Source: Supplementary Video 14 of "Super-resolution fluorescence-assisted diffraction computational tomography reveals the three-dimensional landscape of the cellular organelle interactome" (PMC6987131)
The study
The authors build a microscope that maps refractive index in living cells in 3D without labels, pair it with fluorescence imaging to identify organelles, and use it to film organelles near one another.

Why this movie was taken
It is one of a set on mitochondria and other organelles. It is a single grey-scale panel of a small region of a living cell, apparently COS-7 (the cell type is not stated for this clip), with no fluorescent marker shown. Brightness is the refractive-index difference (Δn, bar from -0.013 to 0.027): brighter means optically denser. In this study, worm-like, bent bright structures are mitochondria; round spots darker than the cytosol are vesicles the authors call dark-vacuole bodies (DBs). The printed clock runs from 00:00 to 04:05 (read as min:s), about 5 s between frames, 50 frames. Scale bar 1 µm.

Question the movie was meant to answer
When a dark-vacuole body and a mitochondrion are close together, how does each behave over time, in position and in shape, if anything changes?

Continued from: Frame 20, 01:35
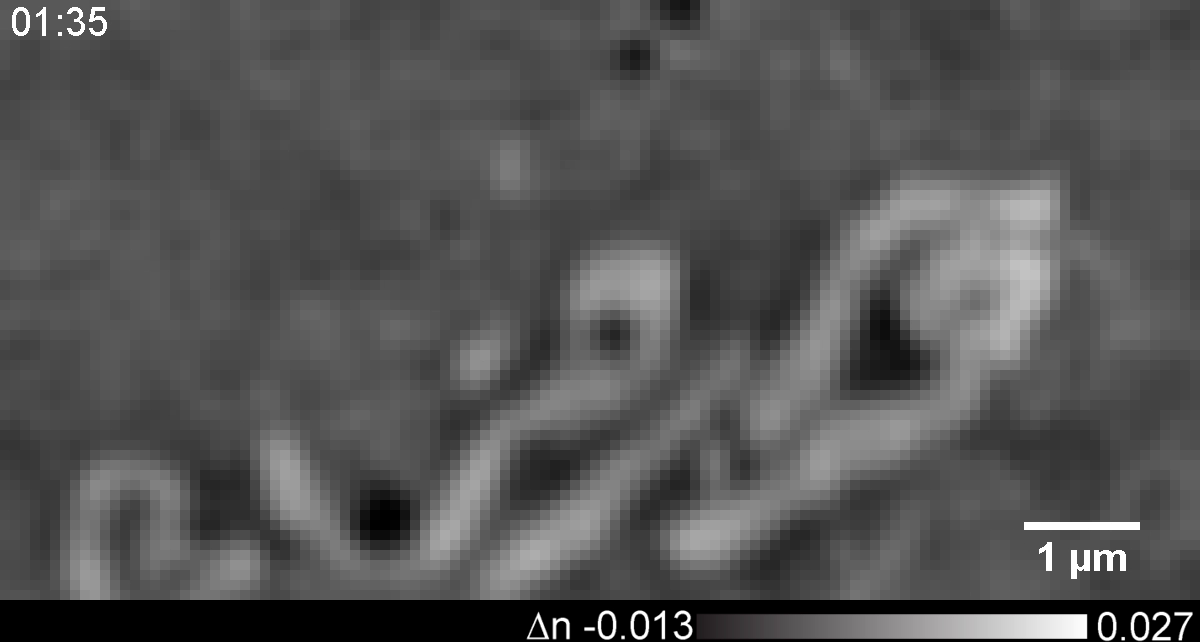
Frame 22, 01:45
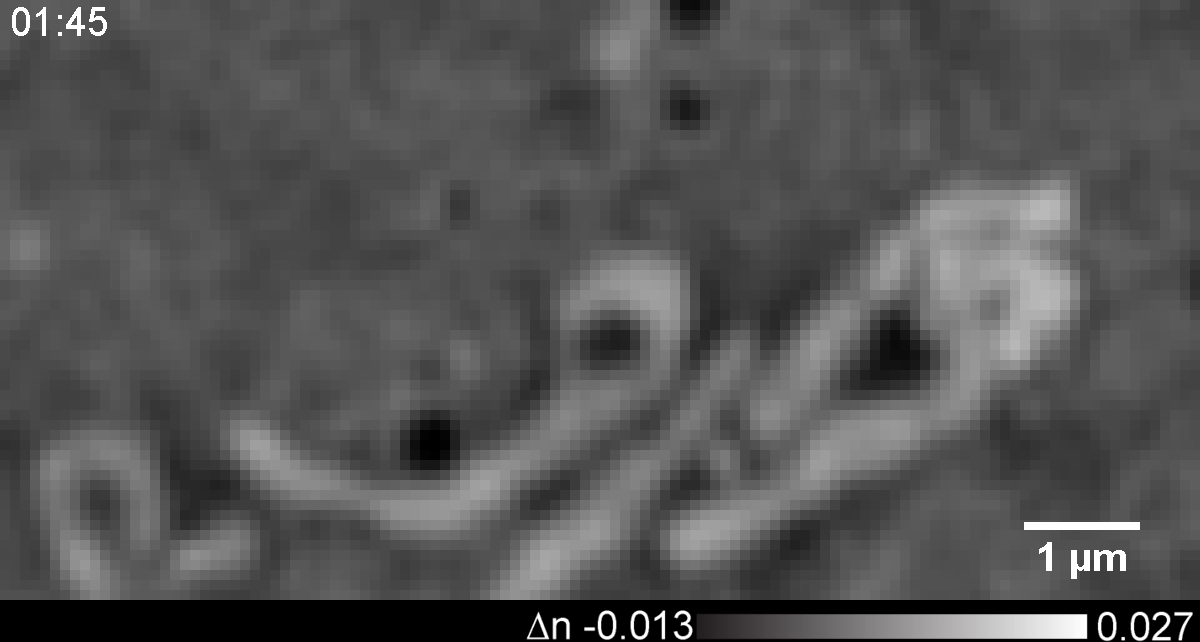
The bent mitochondrial arm springs back as the large DB withdraws, as expected if the DB had been pressing into a flexible tubule. The DB backs out about 0.2 µm by 01:40 and a further 0.6 µm by 01:45, while the V opens into a shallow bow whose apex follows only about 0.35 µm, leaving a wider gap. Elastic recoil fits this lag, though a loose tether or a motor letting go of the arm could also produce it. The dim apex regains density and is continuous, so the arm was not cut; it was thinned by stretch or out of focus.

The DB now lies about 1.6 µm from the arm's tip, so its roughly constant spacing before does not indicate a fixed tether site.

The enclosed DB barely moves as its curl widens around it. A DB above the cluster, without a close mitochondrion, travels about 0.7 µm and then nearly stops. The distant hook shifts outward and its short foot appears to separate, by fission or parting of touching ends.

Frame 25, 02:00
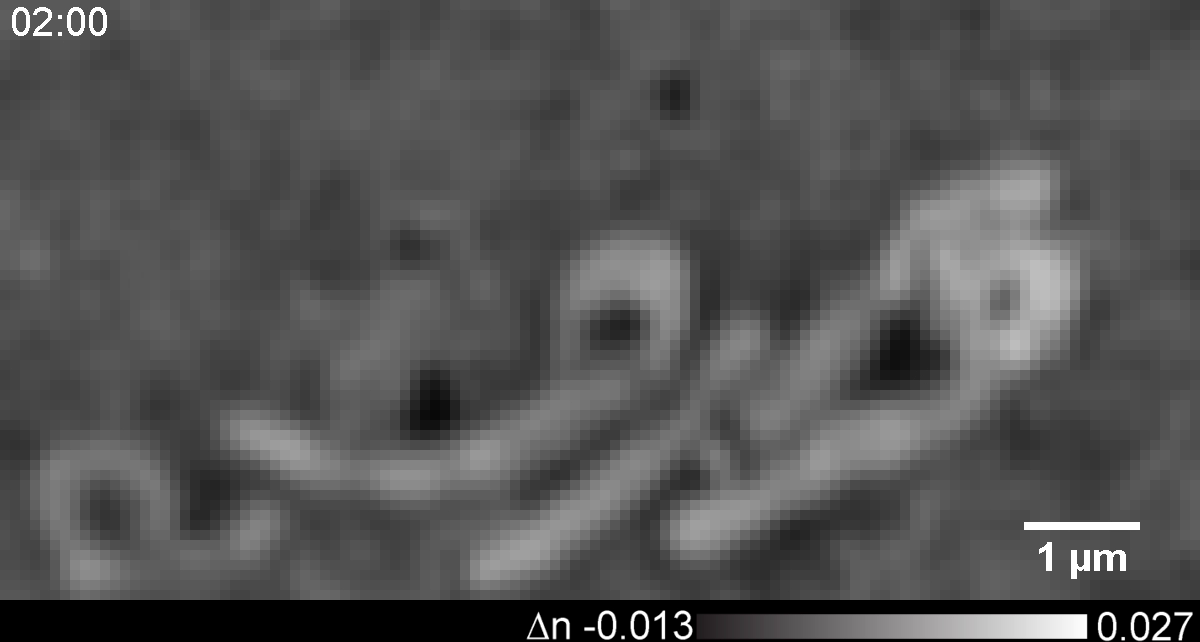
The large DB and its mitochondrial arm finish their retreat together, more slowly, and settle rather than part. The DB backs out about 0.2 µm by 01:50 and slightly less by 01:55, then stops. The bow trails at first, catches up as it flattens, and stops with it, about 0.6 µm from the DB centre to centre. Elastic unbending and a loose tether both remain possible, but unbending alone need not halt with the DB, so the shared stop modestly favours a link. Neighbours shift about 0.1 µm the same way, so flow or cytoskeletal movement may contribute part of the motion.

The distant mitochondrion rounds from a hook back into a ring, and a faint strand now runs from its base to the short foot, weakening the 01:45 fission reading; reconnection or a thin link entering focus would explain it.

Above the cluster, one DB leaves view; the remaining one reverses about 0.5 µm by 02:00, suggesting back-and-forth transport without a mitochondrial neighbour, though swapped identities are possible.

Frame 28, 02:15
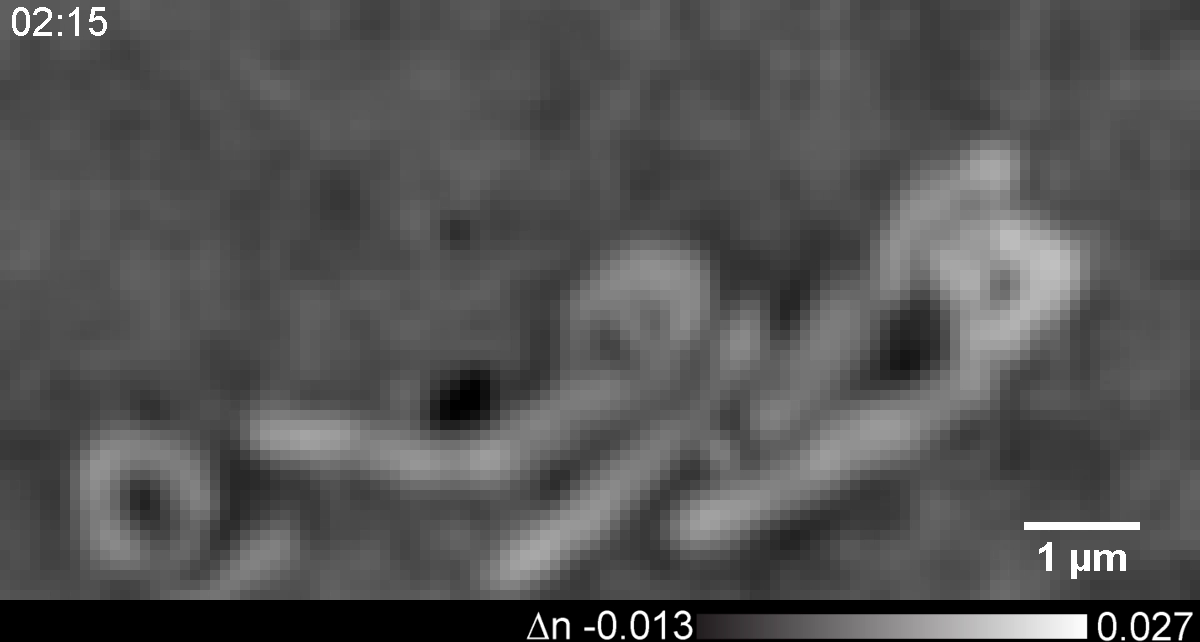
The mitochondrial arm reshapes abruptly while its large DB stands still, so forces independent of the DB can bend it. At 02:05 its outer segment hooks away about 1 µm from the unmoved DB, but the shoulder of the hook stays joined to the inner arm by a bridge as dense as at 02:00. By 02:10 the hook is gone. A brief motor pull kinking the arm or drawing out a side tubule would explain this, as would a separate strand crossing the plane; fission with rapid rejoining is less likely.

The DB then moves about 0.3 µm along the arm toward the curl. By 02:15 it is no longer round but about 1.5 times longer than wide, lying roughly along the arm. Flattening against the mitochondrion, stretching by a motor, or a tilt could do this. The arm's tip, the ring and an isolated small DB shift roughly the same way by 0.2 to 0.4 µm, while the neighbouring loop's main body barely moves. Regional flow or cytoskeletal pull could explain this, so the step says little about tethering.

The enclosed DB fades into two faint spots by 02:15 as its curl tilts, probably through a depth change or an overlapping strand. The ring closes and the strand to its foot disappears, reopening the possibility of fission, or of two mitochondria that merely touched.

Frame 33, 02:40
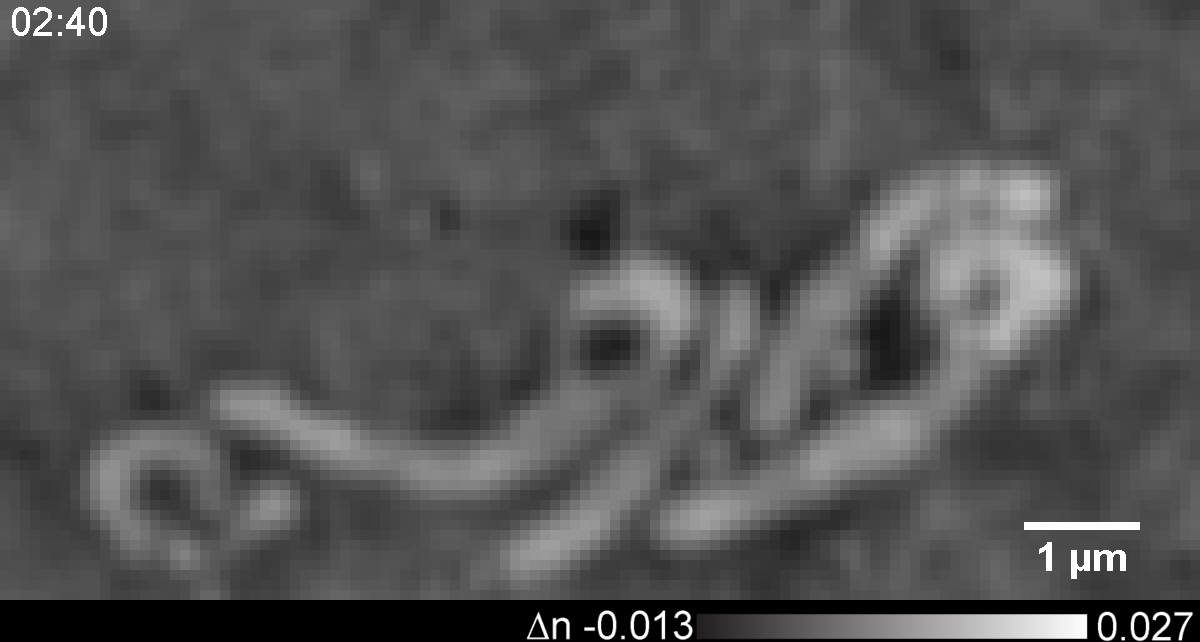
The large DB finally detaches from its mitochondrial arm, so their coupling is reversible rather than a permanent tether. It stays beside the arm until 02:25, drawn out to about 1.7 times its width along the arm, then jumps about 0.6 µm away by 02:30, slows to about 0.2 µm over the next step, and covers about 1.1 µm to reach the outer crown of the curl by 02:40. It is nearly round again at 02:35, once clear of the arm, so contact or a pull there may have deformed it. This stop-and-go travel suits motor transport, with tether release or escape from crowding allowing departure; arrival beside the curl does not yet show capture.

The arm does not follow. It keeps a bend where the DB had been, then forms a smooth, deeper bow as its tip lifts about 0.3 µm. Its curvature therefore does not need the DB's pressure, weakening the earlier elastic-recoil reading and favouring other anchors or motor forces.

The enclosed DB regains its dark lumen by 02:20 and stays within its curl, supporting a depth change. The distant ring reopens into a hook near its foot, and a faint link returns at 02:20, so fission there remains unproven.

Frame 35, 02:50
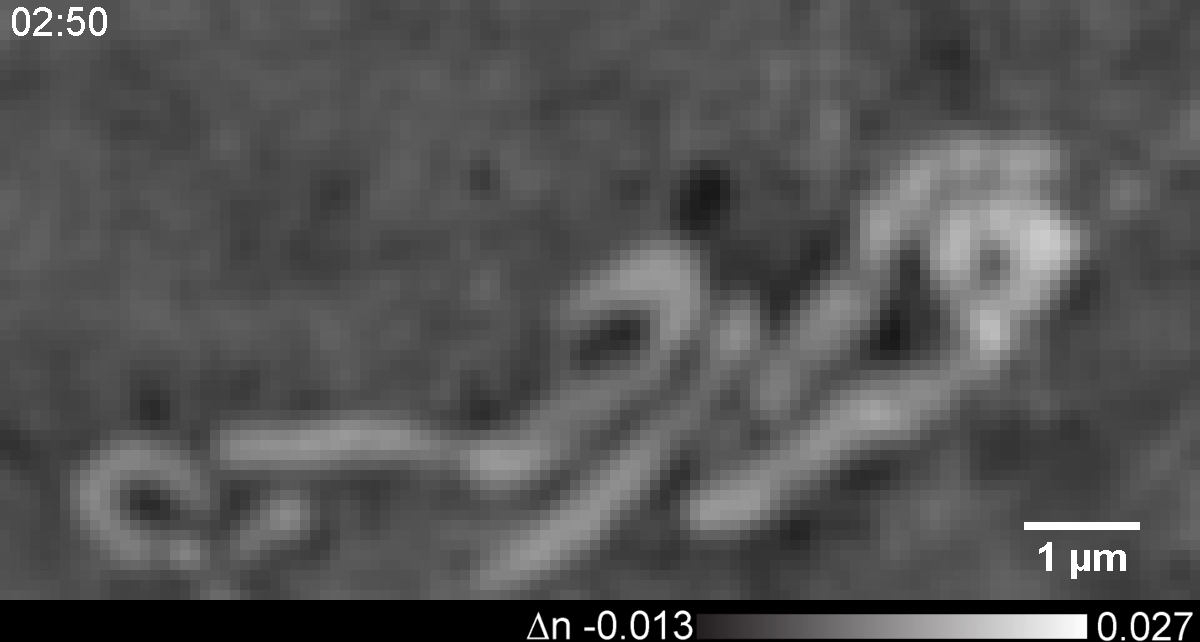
The large DB does not stay captured at the curl. It pauses on the outer crown until 02:45, shifting only about 0.15 µm, then moves about 0.9 µm past the far shoulder by 02:50. The curl draws out about 0.3 µm in roughly the same direction, suggesting a pull through a contact, although a small DB away from mitochondria also moves about 0.5 µm, so flow or cytoskeletal movement may contribute. The enclosed DB stays within the curl, its dark outline lengthening as the curl elongates; the outline may therefore be partly the curl's own opening.

The abandoned mitochondrial arm unbends without its DB: its outer half straightens and the tip swings about 0.4 µm, leaving a kink nearer the base. This suits release of an anchor or motor force, with the DB not required. A slight narrowing at the kink does not establish fission.

In the neighbouring loop, the coil and the pale spot in its opening shift together about 0.25 µm; the spot is denser than the cytosol, so it cannot be counted as a DB here. A mitochondrial bulge divides the loop's dark gap at 02:45 and withdraws by 02:50, so that gap did not split lastingly.

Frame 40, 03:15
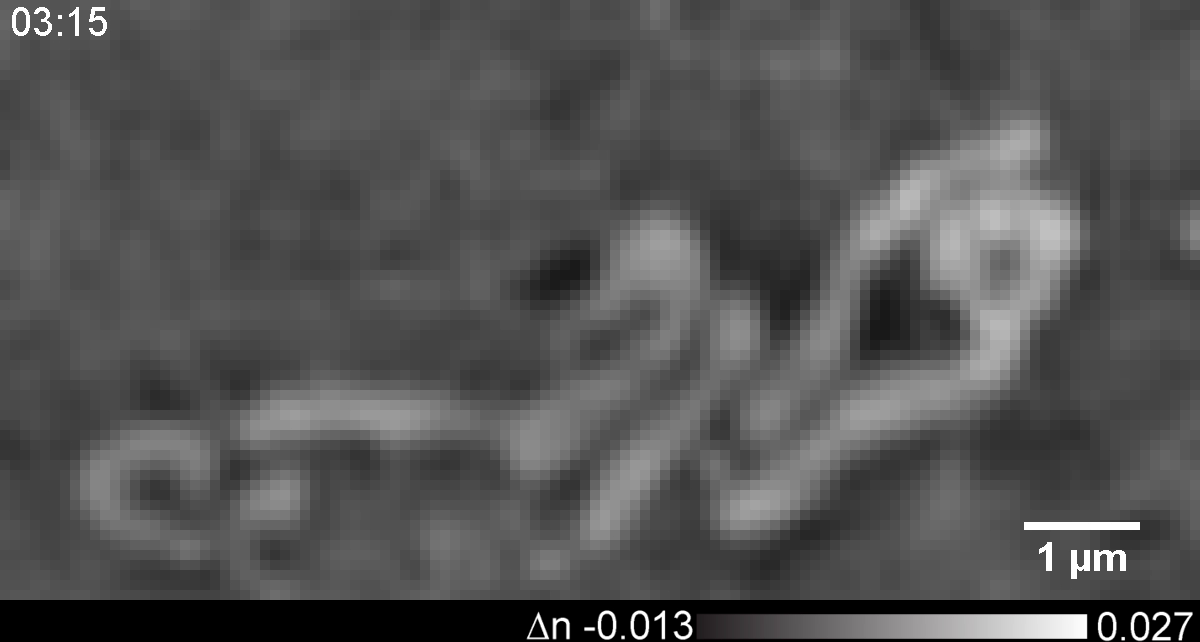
The large DB returns to the curl instead of leaving it, so the 02:50 reading of escape was premature. It moves about 0.5 µm back to the crown by 02:55, hovers until 03:05, slips another 0.5 to 0.6 µm onto the opposite flank by 03:10 and then stops. There it is deformed: it lies almost parallel to the mitochondrial surface, nearly twice as long as wide, and stays so while still, so motion blur is not the cause. Flattening against the curl or stretching between two attachments would fit; a second vesicle or the curl's dark halo merging with it could look alike.

The crown flattens and dips about 0.2 µm as the DB arrives, then rises more than 0.5 µm once it leaves. Pressing and release fit, but the overshoot suggests an additional pull on the curl. The enclosed DB's dark outline narrows and fades, through squeezing between the limbs or a depth change.

The mitochondrial arm thins at its old kink, shows a clear gap at 03:10 and is bridged again at 03:15; stretch or depth change competes with brief fission and refusion.

The straight mitochondrion withdraws its lower end almost 1 µm without a matching advance above, so it shortens or tilts. A faint body near its former end could be a detached fragment, but no division is seen.

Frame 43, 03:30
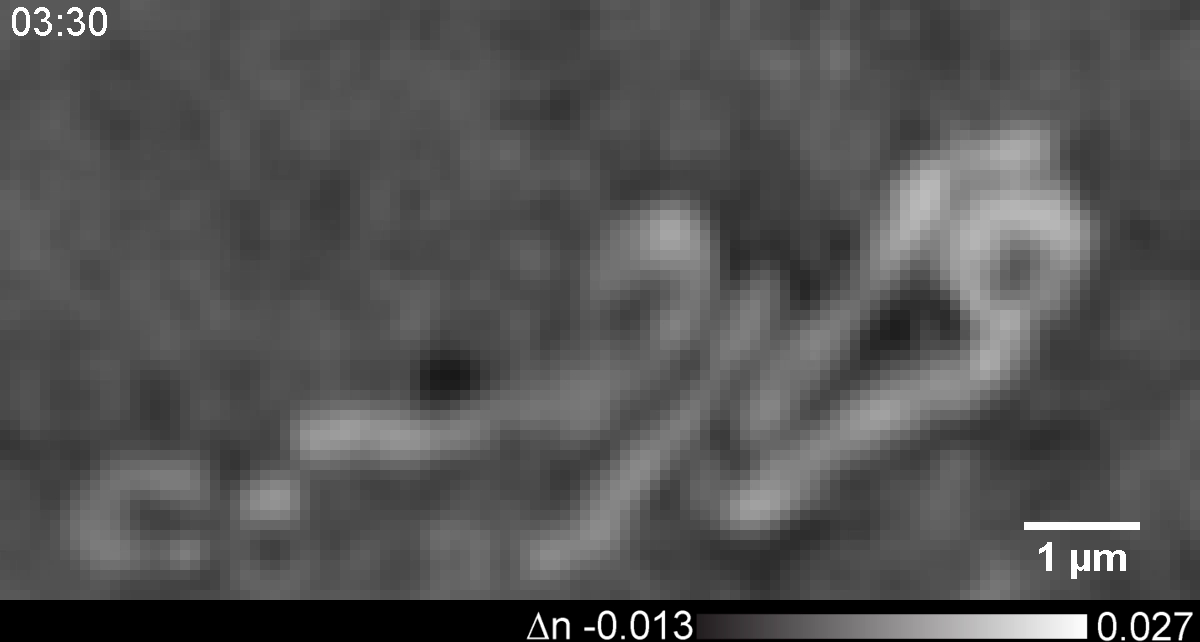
The large DB leaves the curl and returns to the mitochondrial arm it abandoned at 02:30, so this pairing looks repeatable but weak. It moves about 0.4 µm off the curl's flank by 03:20, becoming rounder as it does so, speeds up to about 0.7 µm, then slows to 0.2 µm by 03:30, lying about 0.5 µm from the arm centre to centre. This burst and slowing suit motor transport meeting a tether or obstacle. The arm's tip meanwhile draws back about 0.5 µm, starting before the DB arrives, so the DB cannot have begun it. The kinked base smooths into the curl's lower limb, weakening the fission reading at 03:10.

The vacated curl flank swells outward and its enclosed DB rounds up by 03:25, as expected if the large DB had been squeezing it, but both fade by 03:30, so tilting competes.

The straight mitochondrion extends at both ends, its lower end reaching the faint body seen at 03:15; that was probably its own out-of-focus tip, not a fragment, though refusion remains possible.

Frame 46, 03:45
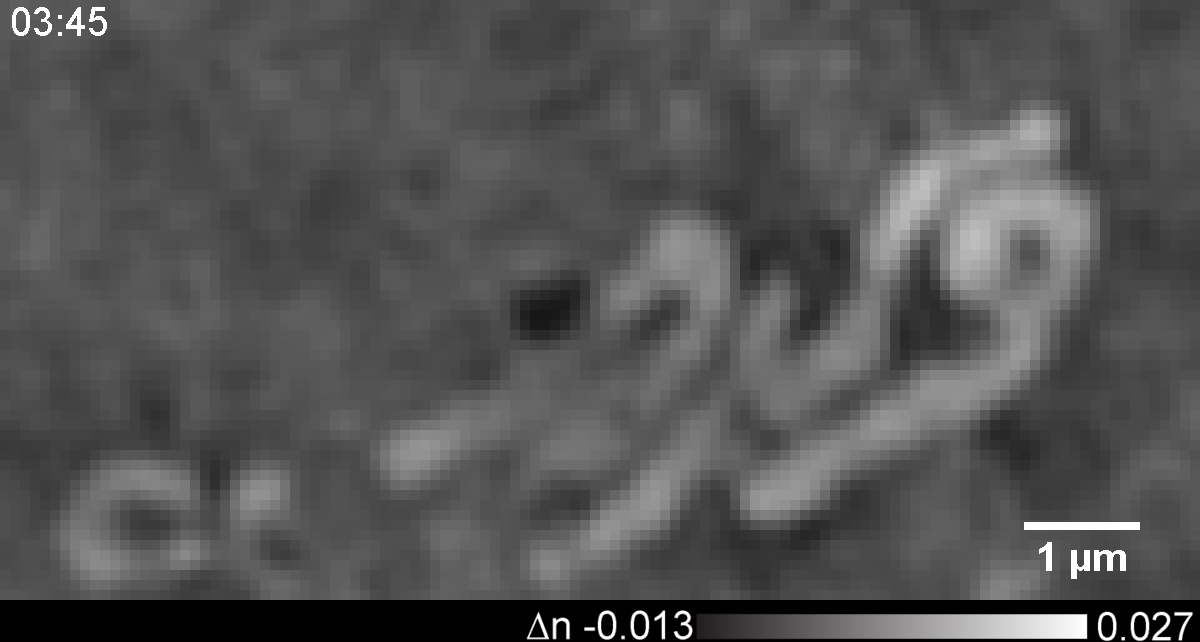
The large DB stays only briefly with its mitochondrial arm, which supports a weak, transient pairing. By 03:35 it slips about 0.4 µm along the arm toward the tip, while the tip itself draws back about 0.45 µm. It then reverses, moving about 0.7 µm in each of the next two steps, and ends nearer the curl's free limb than the arm. The sustained reversal suits a motor switch. The arm's tip keeps withdrawing, by another 0.3 µm, during the first of these steps and stops only in the second, so its retreat matches neither the timing nor the path of the DB; the arm's base fades, so tilting may add to its apparent shortening. The DB is again elongated although it is now clear of the mitochondria, so contact alone does not explain its shape; pulling or smearing during fast movement may contribute.

The straight mitochondrion may be exchanging material with the neighbouring loop. Its upper segment separates by 03:35 and appears joined to the loop's upper strand as a U by 03:45, while its lower end stays put. Fission followed by fusion would fit, but crossing strands changing depth could look the same.

The loop's coil loosens from the outer strand, and the spot in its opening darkens to about cytosol level. The curl becomes a clearer hook, but its dark slit no longer identifies the enclosed DB with confidence.

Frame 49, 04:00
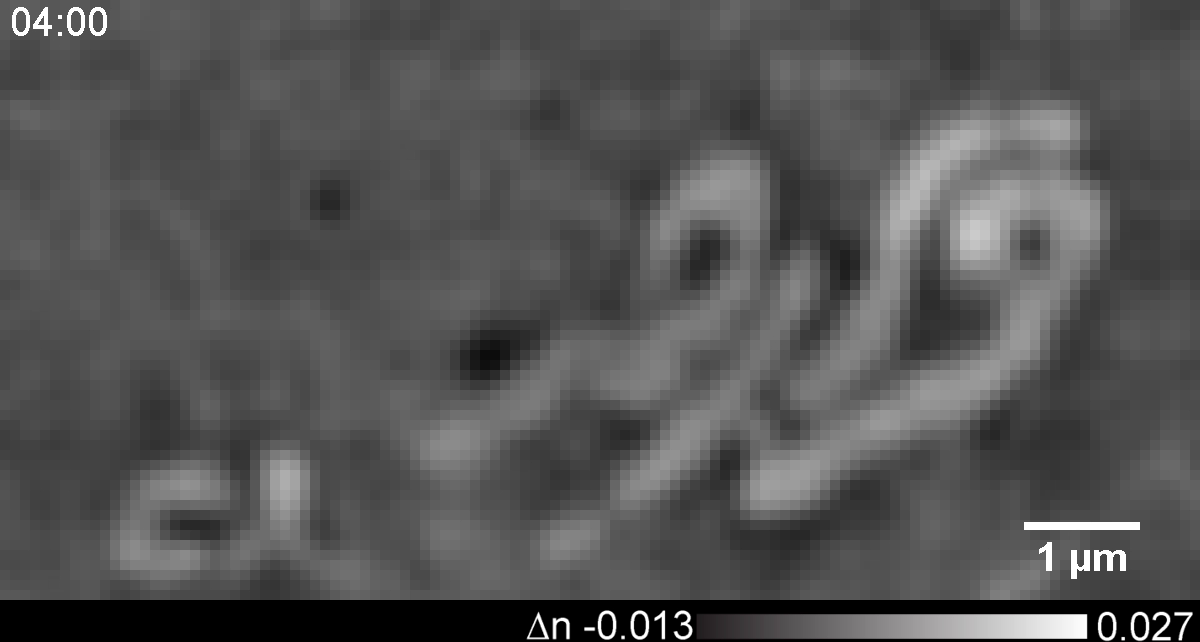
The large DB returns toward its mitochondrial arm, another weak, repeated pairing. It advances about 0.4 µm toward the curl's free limb by 03:50, nearly pauses, then covers about 1 µm by 04:00, stopping about 0.4 µm from the arm's centreline. This stop-and-go reversal suits motor transport. It stays elongated, about 1.6 times longer than wide, even in the pause, so blur from its own travel is not the whole reason. The arm's tip had already been drawing back, by about 0.3 µm overall, so the returning DB did not start it. The ring and its foot shift a similar distance the same way, so a regional pull may contribute.

The curl closes into an oval around a dark lumen, probably the enclosed DB coming back into focus; crown and lumen shift together, mostly by 03:55, supporting coupling.

The straight mitochondrion is continuous again by 03:55 and the U is gone, so the 03:45 reading of exchange with the loop weakens in favour of crossing strands. Its lower end dims at a narrowing by 04:00; constriction or tilt could explain this. The spot in the loop's coil is slightly darker than the cytosol again, as it would be if a DB there came back toward focus or the coil's opening widened.

